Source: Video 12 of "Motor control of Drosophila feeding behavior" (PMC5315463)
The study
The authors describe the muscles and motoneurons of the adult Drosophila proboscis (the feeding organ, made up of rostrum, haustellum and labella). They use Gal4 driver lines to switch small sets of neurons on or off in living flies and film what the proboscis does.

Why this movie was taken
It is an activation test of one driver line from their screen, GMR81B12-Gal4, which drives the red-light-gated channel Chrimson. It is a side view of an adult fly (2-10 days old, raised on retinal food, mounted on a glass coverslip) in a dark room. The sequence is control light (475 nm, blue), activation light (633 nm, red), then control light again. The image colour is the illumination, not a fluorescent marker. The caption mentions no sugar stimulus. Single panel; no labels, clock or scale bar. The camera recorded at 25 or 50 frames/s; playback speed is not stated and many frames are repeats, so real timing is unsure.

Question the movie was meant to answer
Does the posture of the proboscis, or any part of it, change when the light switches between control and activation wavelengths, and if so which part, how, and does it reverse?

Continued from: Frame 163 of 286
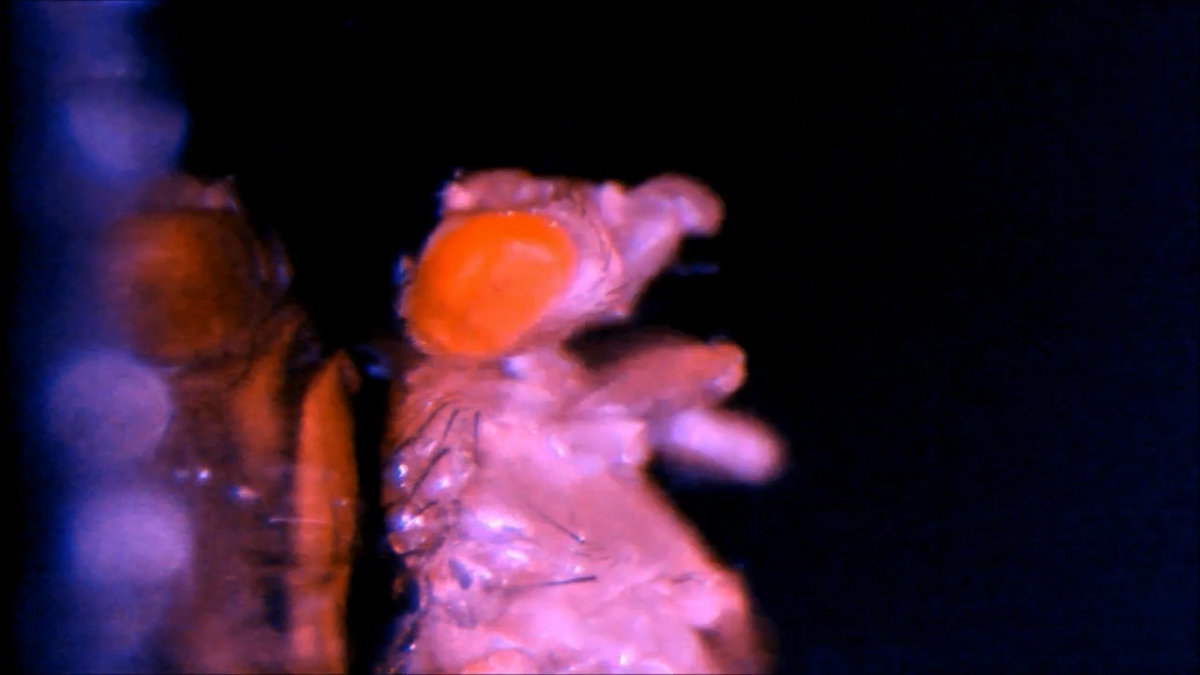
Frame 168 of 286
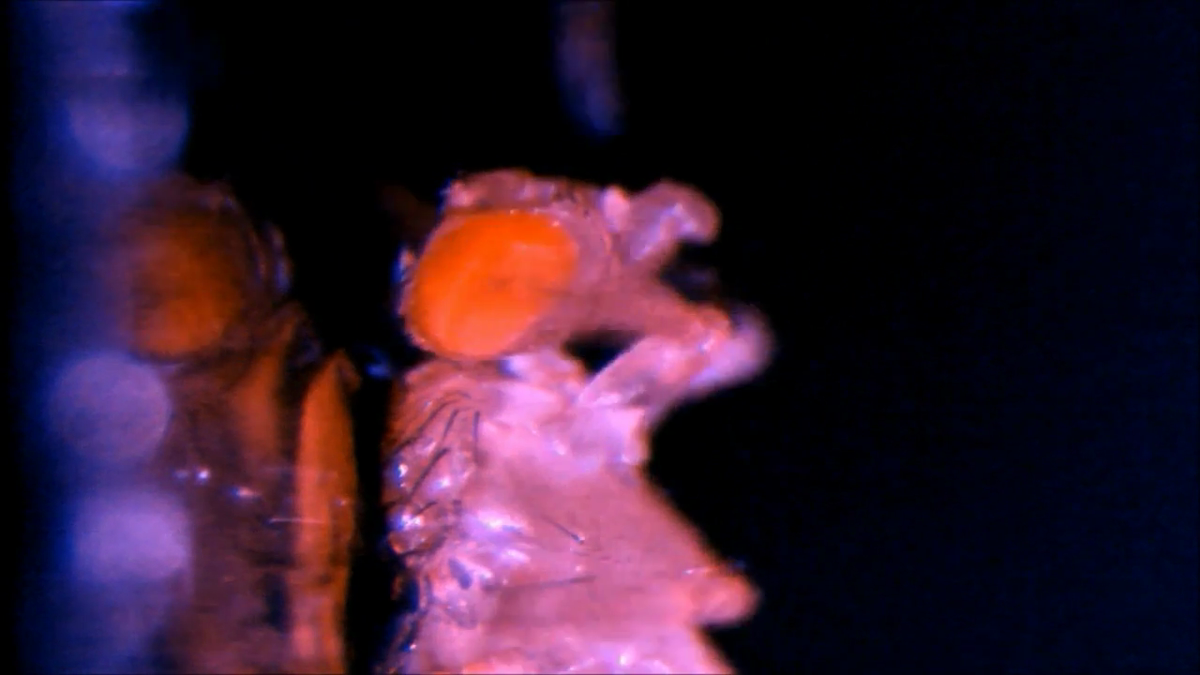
The labella hold their new, swung-out posture under red light, as expected if the GMR81B12 neurons give sustained drive to the labellar extensor. The stalk still projects from the front of the head with its lobed tip hooked over, almost unchanged, while the near foreleg moves independently below it. This makes the overlapping tarsus considered earlier less likely. The hold spans only two distinct images, because the other frames are repeats.

The stalk does not lengthen and the maxillary palp does not move outward, so neither haustellum extension nor rostrum protraction follows. Parting of the two labellar lobes, a separate movement made by another muscle (PMC7316511), is not seen, but a side view could hide it.

The near foreleg abruptly lifts its knee and folds its tibia back toward the eye, now hiding the lower face. A defocused knee then rises behind it and a limb appears above the head, probably the opposite foreleg. Similar bilateral lifts occurred in control light, so this is probably continued grooming or struggling. It shows that leg circuits remain active during stimulation.

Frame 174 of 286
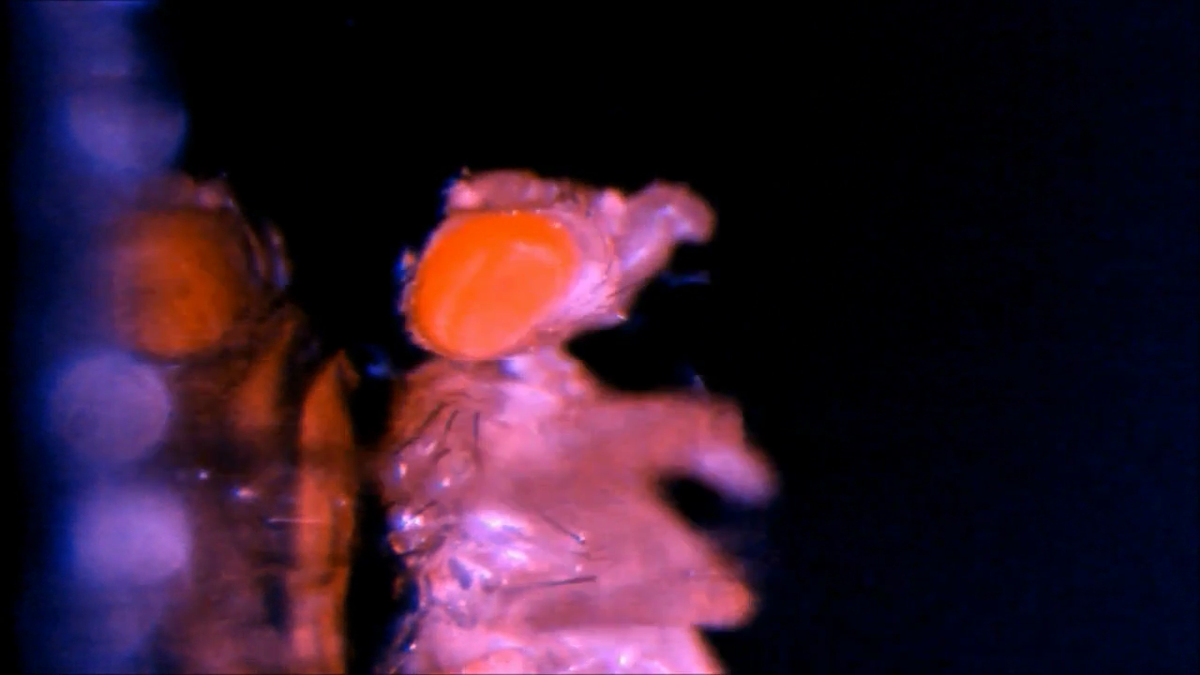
The fly keeps its labella swung out under red light, consistent with sustained drive from the GMR81B12 neurons rather than a brief twitch. The stalk barely moves while both forelegs shift. When the near foreleg finally drops from the eye, the stalk can be traced to a broad base on the lower head, with clear space between it and the legs. This makes an overlapping tarsus very unlikely. The stalk is probably the flexed haustellum and the hooked, lobed tip the labella. The maxillary palp beside it has not moved outward, so the rostrum shows no added protraction. A labellar extensor acting largely alone remains the simplest cause.

The opposite foreleg descends first, while the near one holds its bend and drops later in a blur. Leg motoneurons thus vary their output while proboscis posture stays steady, suggesting that the posture is not simply a by-product of the leg movement. Reversal in control light is still the missing test.

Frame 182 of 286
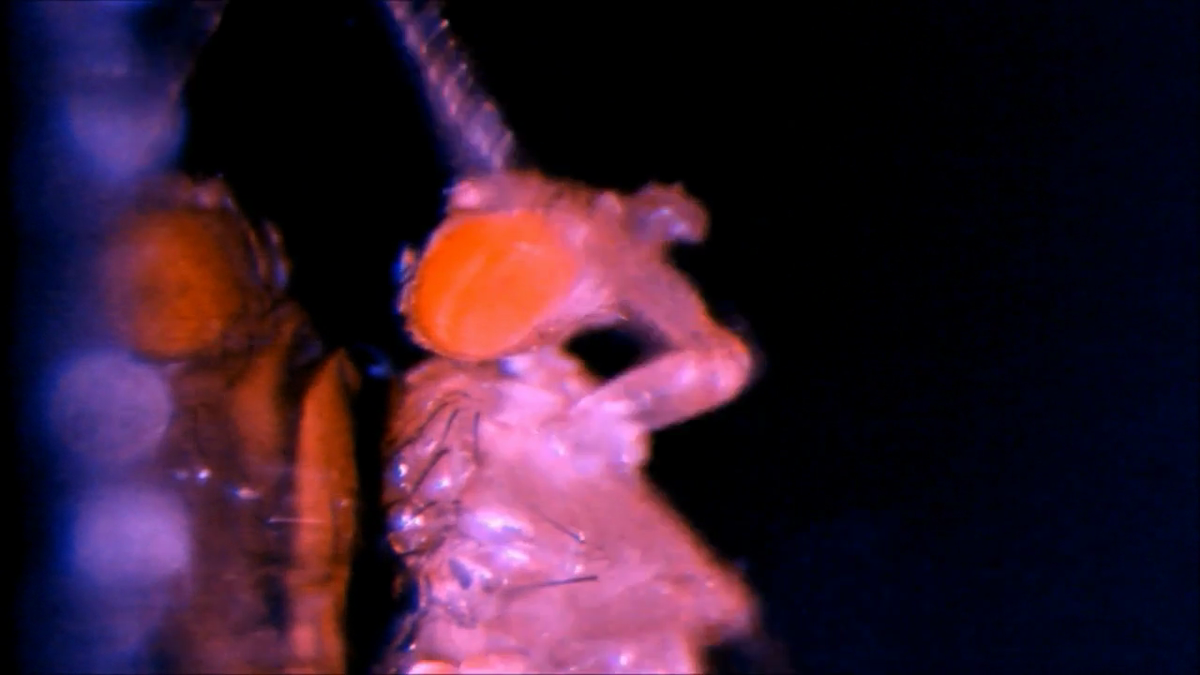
The fly keeps its labella swung out as red light continues, so the GMR81B12 neurons are probably still providing tonic drive, most simply to the labellar extensor. While only the opposite foreleg is raised, the stalk keeps its length, angle and hooked tip. When the near tibia finally crosses the stalk and hides its base, the tip remains in nearly the same place beyond it. The haustellum shows no further extension and no parting of the labellar lobes appears, so drive still seems confined to one step of the feeding sequence.

The forelegs rise in turn: the opposite one folds up first as a defocused bend and pauses, then the near one rises in a blur and settles across the eye, tarsus pointing back over the head. The opposite leg also led when they came down, hinting at alternating left-right leg drive. The near leg's return to its control-light posture supports ongoing grooming, though struggling remains possible.

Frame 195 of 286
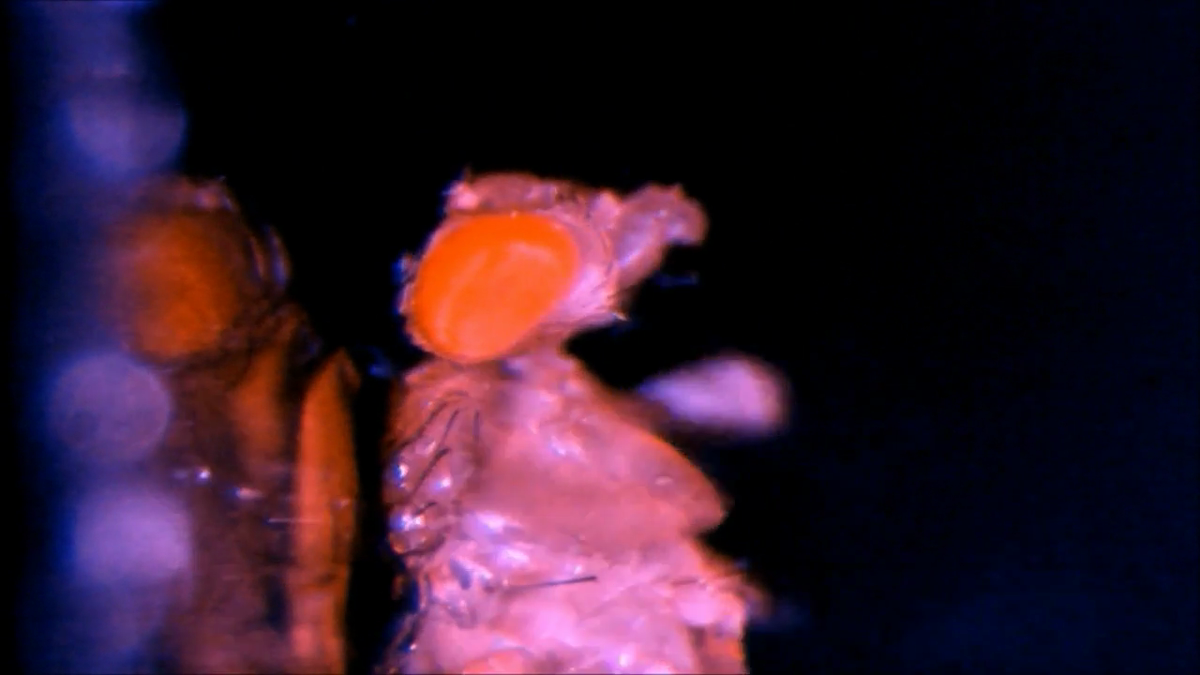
The GMR81B12 neurons are probably still holding the labella extended under red light. Once both forelegs leave the head, the whole stalk is exposed. It keeps nearly the same length and angle as before, and its lobed tip still curves back toward the thorax. Nothing supports it from outside, so tonic muscle drive in the proboscis, rather than a leg propping it up, best explains the hold. In other work the labellar extensor lies inside the haustellum and pulls on the labella (PMC7316511), so it could hold this posture without moving the joints nearer the head. The haustellum does not straighten and no labellar lobes part, which fits labellar extension without the rest of the sequence.

The opposite foreleg briefly swings up past the proboscis tip, drops out of view and returns, while the near leg stays across the eye. The near leg then falls quickly toward the thorax, and the opposite one follows as a blurred bend. The near leg leads this time, which weakens the earlier hint of a fixed left-right order. Grooming or struggling remains the likely cause.

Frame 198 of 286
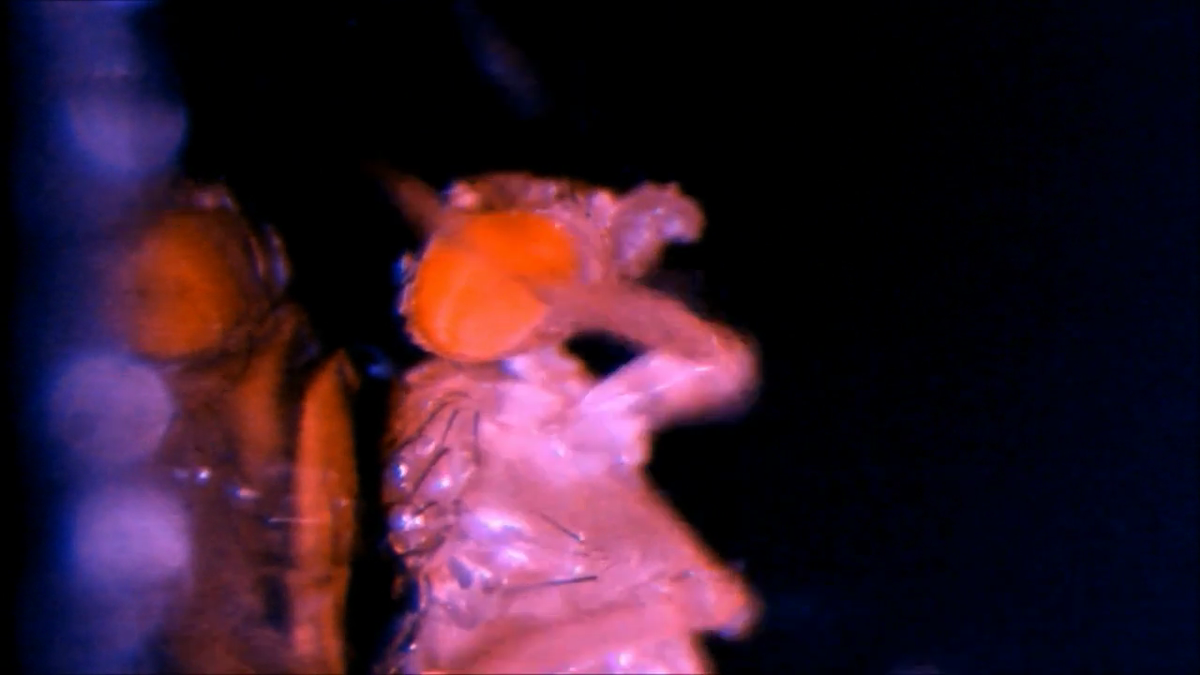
The GMR81B12 neurons are probably still holding the labella extended: the hooked tip stays in place as the near foreleg rises, and the tibia ends up covering only the base of the stalk. This repeats the earlier dissociation: leg drive changes abruptly while proboscis drive looks tonic. The haustellum shows no clear straightening and no labellar lobes part, so a response limited mainly to the labellar joint remains the simplest reading. Slower recruitment of the muscles that move the haustellum or rostrum has still not appeared under red light.

The near foreleg lifts its knee from beside the thorax in a fast blur, then settles with its tibia across the eye and tarsus past the back of the head. A faint limb beyond the head is probably the opposite tarsus, suggesting that both forelegs are raised together. The same posture occurred in control light, so it probably reflects continuing grooming or struggling rather than a feeding movement. Whether the labella fold back in control light remains untested.

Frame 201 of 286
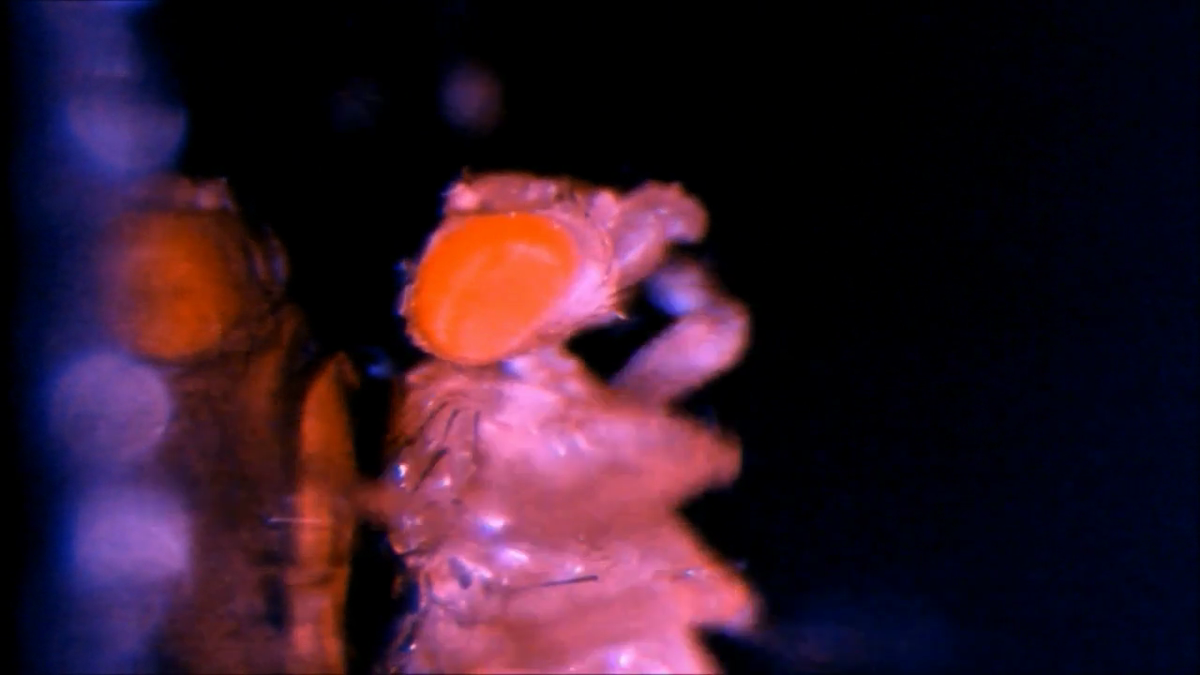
The GMR81B12 neurons are probably still holding the labella extended under red light, because the stalk and its hooked tip stay put while the near foreleg drops from the eye to the thorax. The opposite foreleg's bent limb, revealed behind it, reaches close to the base of the stalk without visibly deflecting it. Contact cannot be judged because that limb is out of focus. With the lower face and its bristles clear, no further haustellum extension or parting of the labellar lobes appears, so the response still looks like labellar extension alone.

The near foreleg descends still folded: its knee falls beside the thorax and its tarsus swings back across the body side. Earlier strokes mostly moved the joints at and beyond the knee. Here muscles nearer the body probably lower the whole limb while the tibia stays flexed. The opposite leg remains raised, showing that left and right leg drive can separate. Grooming or struggling still explains this better than a feeding movement.

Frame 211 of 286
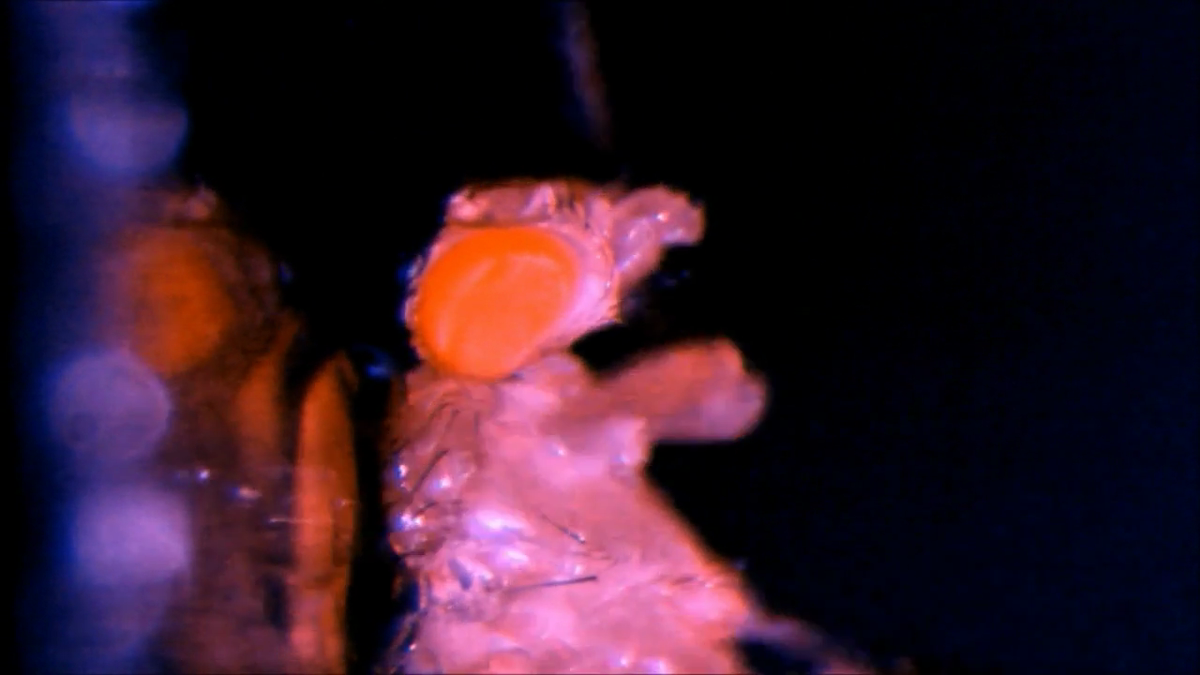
The GMR81B12 neurons are probably still sustaining labellar extension under red light. When the opposite foreleg drops away from the face, the stalk and hooked tip do not follow, so that leg was not propping them up. They also hold as the leg returns, again separating tonic proboscis drive from changing leg drive.

At the end, the head shifts slightly toward the thorax and the hook looks somewhat blunter. The maxillary palp shifts back with the head, so neck muscles or leg forces probably turned the head and changed the view. No clear haustellum straightening or parting of the labellar lobes appears, and the reading of labellar extension stands.

The opposite foreleg lowers quickly, then rises again while the near leg stays folded. The near knee lifts next and pauses; finally both forelegs overlap as a blunt projection below the head, matching the limb seen in control light. Leg motor circuits thus remain active through red light, probably in grooming or struggling.

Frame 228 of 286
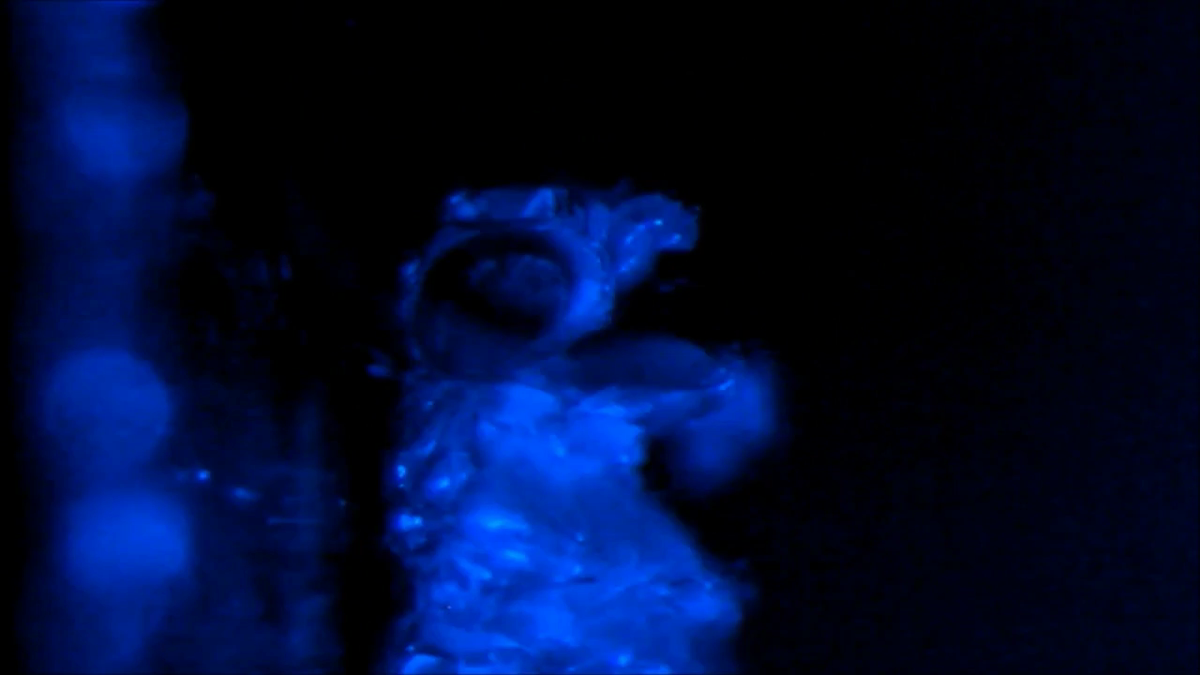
The GMR81B12 neurons have just lost their red light, but the labella are still swung out: the stalk and hooked tip keep nearly the same outline in the first control-light view. This is not yet a failed reversal. Chrimson channels take time to close, and neuronal firing and muscle tension may outlast them; residual activation by the control light is also possible. If the posture persists, the case for red-light dependence weakens. Through the end of red light, the haustellum did not straighten and no labellar lobes parted. The blunter hook seen in the last note also did not develop further, so a small head turn remains its likeliest cause.

The near foreleg alternates repeatedly between a raised, blunt bend and a lowered, folded posture across the thorax, while a faint limb, probably the opposite foreleg, comes and goes near the face. This recurrence suggests rhythmic flexor-extensor drive, favouring grooming, although rhythmic struggling remains possible. Both forelegs overlap below the head after the switch, so leg activity does not stop abruptly.

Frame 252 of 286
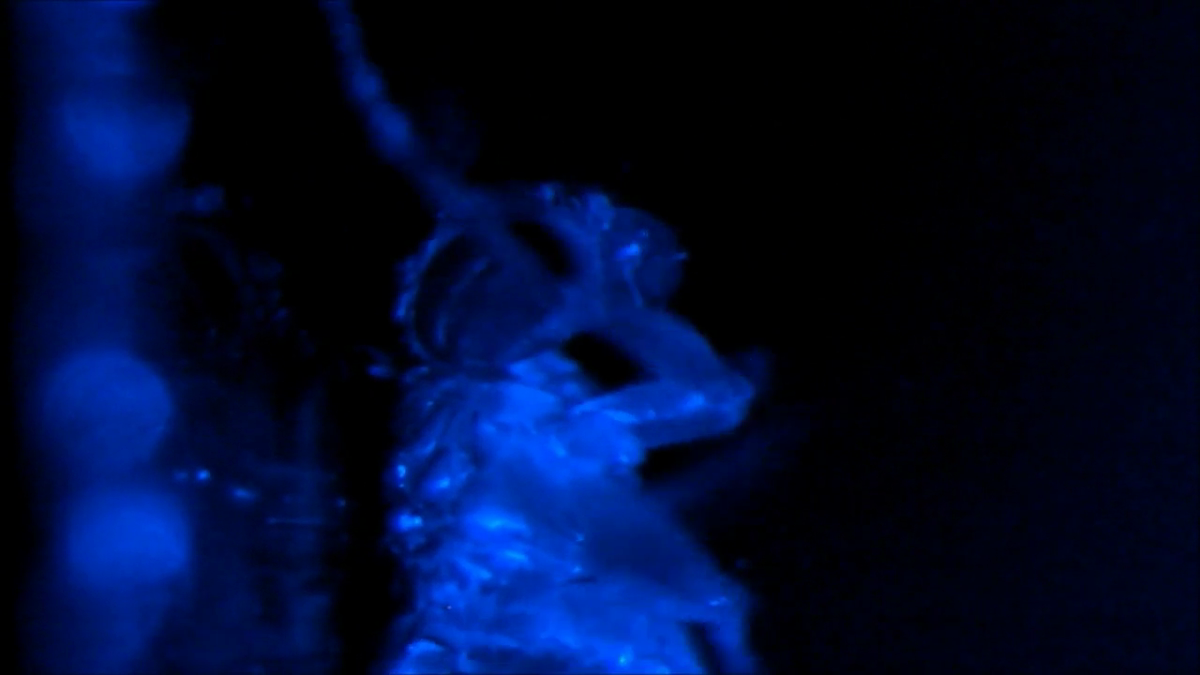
The labella fold back against the haustellum soon after red light ends, as expected if GMR81B12 neurons lose their Chrimson drive and extensor tension falls. The hooked tip stays out for three distinct control-light images, counting the one at the switch. It then swings back toward the thorax through one intermediate view and rounds up into the compact, bristly mass seen before stimulation. That shape persists through the rest of the interval while the forelegs change position, so it is a stable refolding rather than a flicker. A faint strand, probably a tarsus, passes the tip during the change and might have nudged it, but the fold outlasts that pass.

This supplies the missing reversal and strengthens the case for a red-light-dependent labellar extension; the carry-over in the last note was brief. Unfolding needed two new images after onset, so release seems to start somewhat later after the switch than recruitment did. Elastic recoil, labellar retractor muscles or both could refold the tip, and the frames cannot separate them.

The forelegs keep sweeping, and the near tibia ends across the eye with its tarsus behind the head. Leg activity therefore spans both light conditions and probably reflects grooming or struggling, independent of the proboscis response.

